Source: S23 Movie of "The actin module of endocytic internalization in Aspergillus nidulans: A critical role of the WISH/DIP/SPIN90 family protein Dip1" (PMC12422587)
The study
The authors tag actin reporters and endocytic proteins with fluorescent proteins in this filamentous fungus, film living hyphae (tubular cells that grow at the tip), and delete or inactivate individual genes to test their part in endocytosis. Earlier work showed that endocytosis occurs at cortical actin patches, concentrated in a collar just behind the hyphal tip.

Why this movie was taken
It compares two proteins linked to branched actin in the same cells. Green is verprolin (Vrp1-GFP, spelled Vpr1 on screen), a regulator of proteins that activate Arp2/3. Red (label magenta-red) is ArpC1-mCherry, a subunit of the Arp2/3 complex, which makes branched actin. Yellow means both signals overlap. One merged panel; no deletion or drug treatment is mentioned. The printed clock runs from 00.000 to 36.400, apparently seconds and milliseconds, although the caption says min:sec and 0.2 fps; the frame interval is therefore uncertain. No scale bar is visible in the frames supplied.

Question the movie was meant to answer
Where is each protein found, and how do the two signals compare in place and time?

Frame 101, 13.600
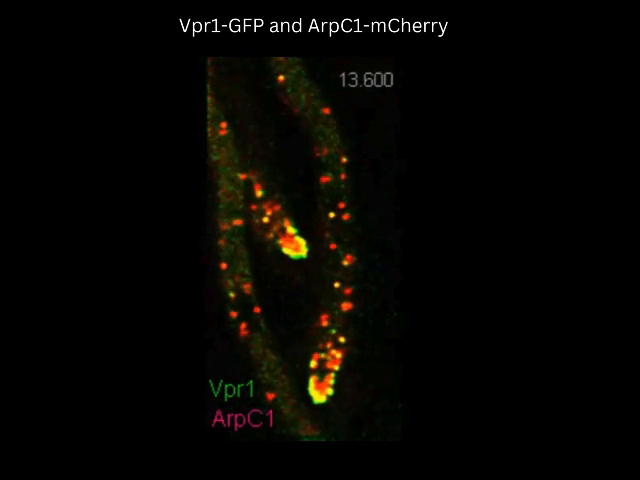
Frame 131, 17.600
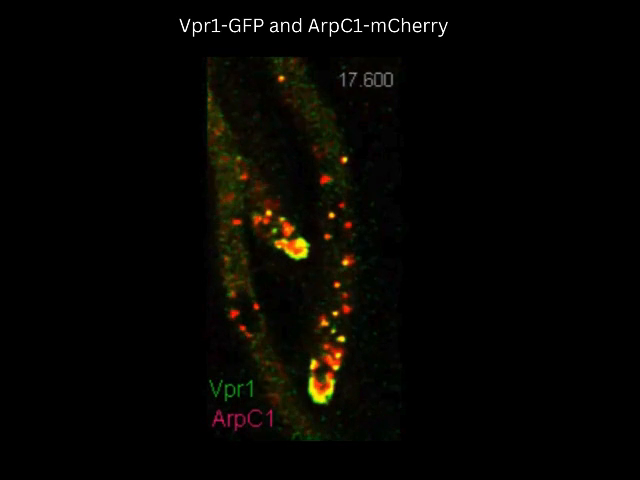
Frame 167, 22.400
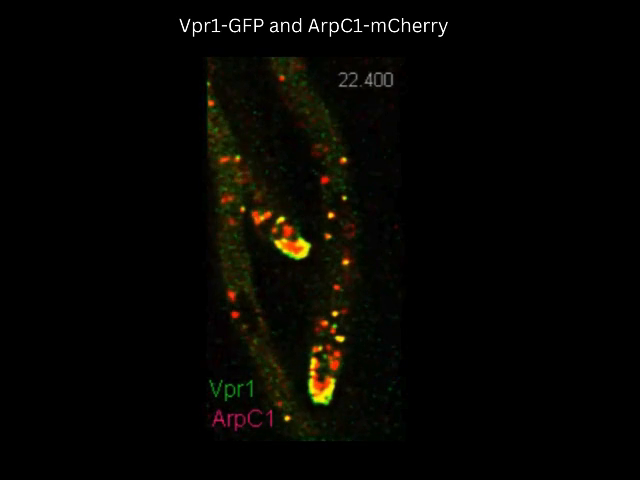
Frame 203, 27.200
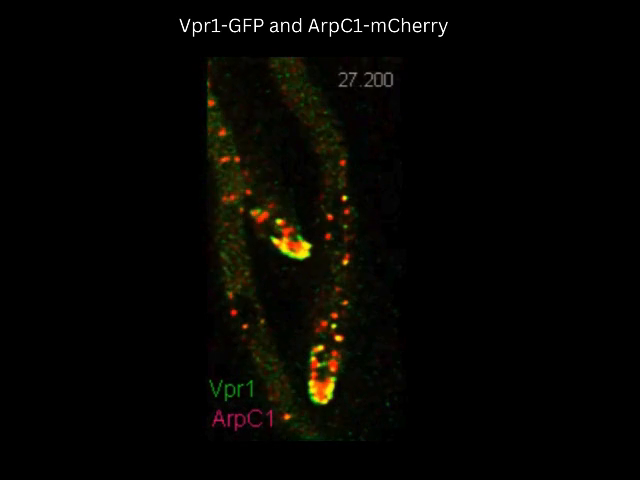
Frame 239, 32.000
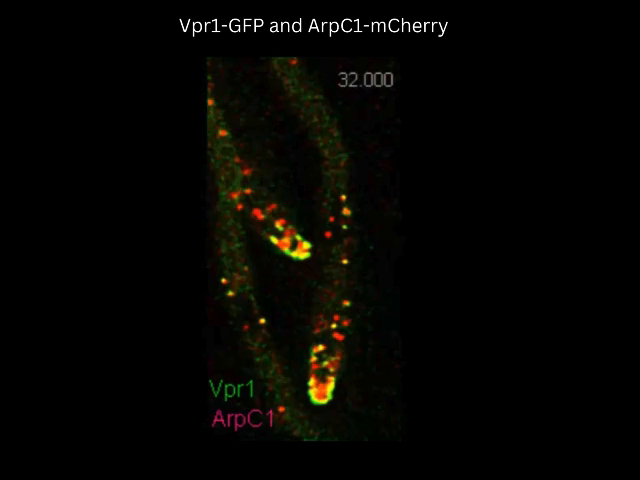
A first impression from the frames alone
One long-lived Vrp1/ArpC1 site has ArpC1-only partners appear beside it repeatedly, on the same side. Seen: from about 13.600 a compact two-protein spot has an ArpC1-rich, Vrp1-poor partner on its side facing away from the tip. The partner separates and dims by about 20.800, and ArpC1 is close beside the spot again at 21.600. After a period in which the spot is mostly alone, an ArpC1 partner is present at 27.200, stands clear at 28.800, and ArpC1 again touches the spot at 30.000-31.200 before going. The two-protein spot stays almost in place and becomes mostly ArpC1 only by about 36.400. Established: the ordinary sequence in these notes is one Vrp1 loss per patch, after which ArpC1 moves. Inference: this may be a reusable hotspot where Vrp1 stays at the cortical base while successive actin-coated structures leave. That would explain the longest Vrp1 dwell (about 20 clock units). The earlier note read the 27.200 pair as two sites of different ages; repeated pairing on the same side makes this worth retesting. Two closely spaced independent sites, or one patch of fluctuating brightness, remain possible.

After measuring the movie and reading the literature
Long-lived endocytic spot beside a neighbouring actin patch
One endocytic spot in a fungal hypha held its actin-regulator protein about twice as long as usual while Arp2/3-only signal came and went beside it, but at most one of these neighbours could have come from the spot, so repeated launching from one site is not shown.

The decisive tests (raw intensities, a z-series, a coat or cargo marker) cannot be run on this file, so the parentage of the neighbours is untested. What follows concerns one site.

Endocytic patches in this fungus normally carry Vrp1 for about 8 s, lose it, and only then move as ArpC1-coated remains. The first reader saw a spot keep Vrp1 while ArpC1-only neighbours appeared beside it, and proposed a reusable site.

The images are as described. The movie contains 92 distinct time points 0.4 s apart. The spot holds Vrp1 for 19.6 s, the longest of 58 events; the median of 30 uncensored events is 9.4 s. Its position barely shifts, and ArpC1 persists to the end. One ArpC1-only partner is present early; another stands clear at 27.6-29.6 s, returns to touch the spot at 30-31.2 s and vanishes. Both lie away from the tip.

Repeated launching is not supported. Partner 1 is bright by 10 s, whereas the spot rises steeply only at 12.4-14 s, leaving at most one possible departure. In that one, ArpC1 at the spot does not rise beforehand. Diffuse ArpC1 lies on the same side through most of 8.4-31.2 s, so part of the recurrence may be one signal sharpening and blurring. Two or more episodes occur at 36-37% of comparable positions, and long-lived sites have hardly more partners than short-lived ones.

Several measurements point the other way. A weak Vrp1 glow exists at the spot when partner 1 appears. Neither partner shows a Vrp1 phase of its own. The haze almost disappears at 24.4-25.2 s. Partner 2 sharpens in contact with the spot, whose ArpC1 falls 13% as it separates. Three same-sided episodes occur at only 3% of positions, though that test was chosen afterwards.

My reading (inference, about 70%) is a slow or stalled patch beside one or two independent late-stage patches; partner 2's 4-5 s life, wandering and lack of Vrp1 fit the ordinary motile phase. Two overlapping rounds could also explain the long dwell. In S22, 3 of 71 ArpC1 events last at least 20 s, one plainly stationary for at least 32 s, without clear repeated departures by eye.

Fig 12 plots Vrp1 dwells only near 7-10 s. Consecutive pits at one location are known as mammalian clathrin hot spots, and Vrp1 near 20 s is normal in budding yeast. What remains new is one long-dwell site and one neighbour of unknown origin.

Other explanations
1. Reused cortical base (first reader): Vrp1 stays while actin-coated structures leave. For: partner 2 separates from contact, with a 13% ArpC1 drop at the site; three same-sided episodes. Against: partner 1 was bright before the site's main rise, leaving at most one possible departure; no ArpC1 rise before it. About 8% for repeated departures.
2. Two successive, overlapping rounds at one sub-resolution site: 19.6 s is about 2.4 published Vrp1 dwells, and Vrp1 dips at 23.6 s. Against: no clear trough, centroid fixed. About 15%; can coexist with separate neighbours.
3. One patch of fluctuating brightness, or compression: two resolved red peaks 8-9 px apart over several distinct images exclude this for partner 2. The short Vrp1 dip at 30.4 s may be chroma bleed from the touching red partner (inference). About 5%.

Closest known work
Nearest: PMC12422587 (source; passages opened): same Vrp1-then-motile-ArpC1 order; differs in reporting Vrp1 dwells near 8 s and no site reuse. What is left as new is only one wild-type-like site with a 19.6 s Vrp1 dwell, plus partner 2 of unknown parentage.
PMC2731173 (passages opened): mammalian clathrin 'hot spots', canonical pits forming consecutively at one location, each resolved by an uncoating burst, and longer-lived plaques. This is the same idea as the reuse claim; it also illustrates an independent pit briefly overlapping a plaque, the confound here.
PMC10011730 (passages opened): budding-yeast wild-type Vrp1 averages about 20 s, prolonged in abp1(SH3 deletion). Similar dwell, different species, no repeated departures in the passages read.
PMC5559269 (passages opened): yeast sla1/pan1 mutants have stable non-motile sites and actin comet tails; mutant, not wild type.
PMC5880334, PMC3365027, PMC6908435: search hits, not opened.

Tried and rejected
Nearest-neighbour track durations were inflated by on-screen text and noise linking; replaced by half-maximum dwell at fixed positions, which can still merge crowded neighbours. Two nulls, focal window and random windows, gave similar results. Long-dwell sites as a group hardly differ from short ones (21% v 18% of time with a partner; 4.8 v 4.2 episodes per 100 s). Mass balance between site and partner was rejected because display values are compressed and nearly saturated early on. S22 automated dwell (median 7.2 s) is below the published 14 s because fixed-position tracking loses motile patches, so it only shows that long static patches exist. Could not be run: raw intensities, z-series, coat or cargo marker.

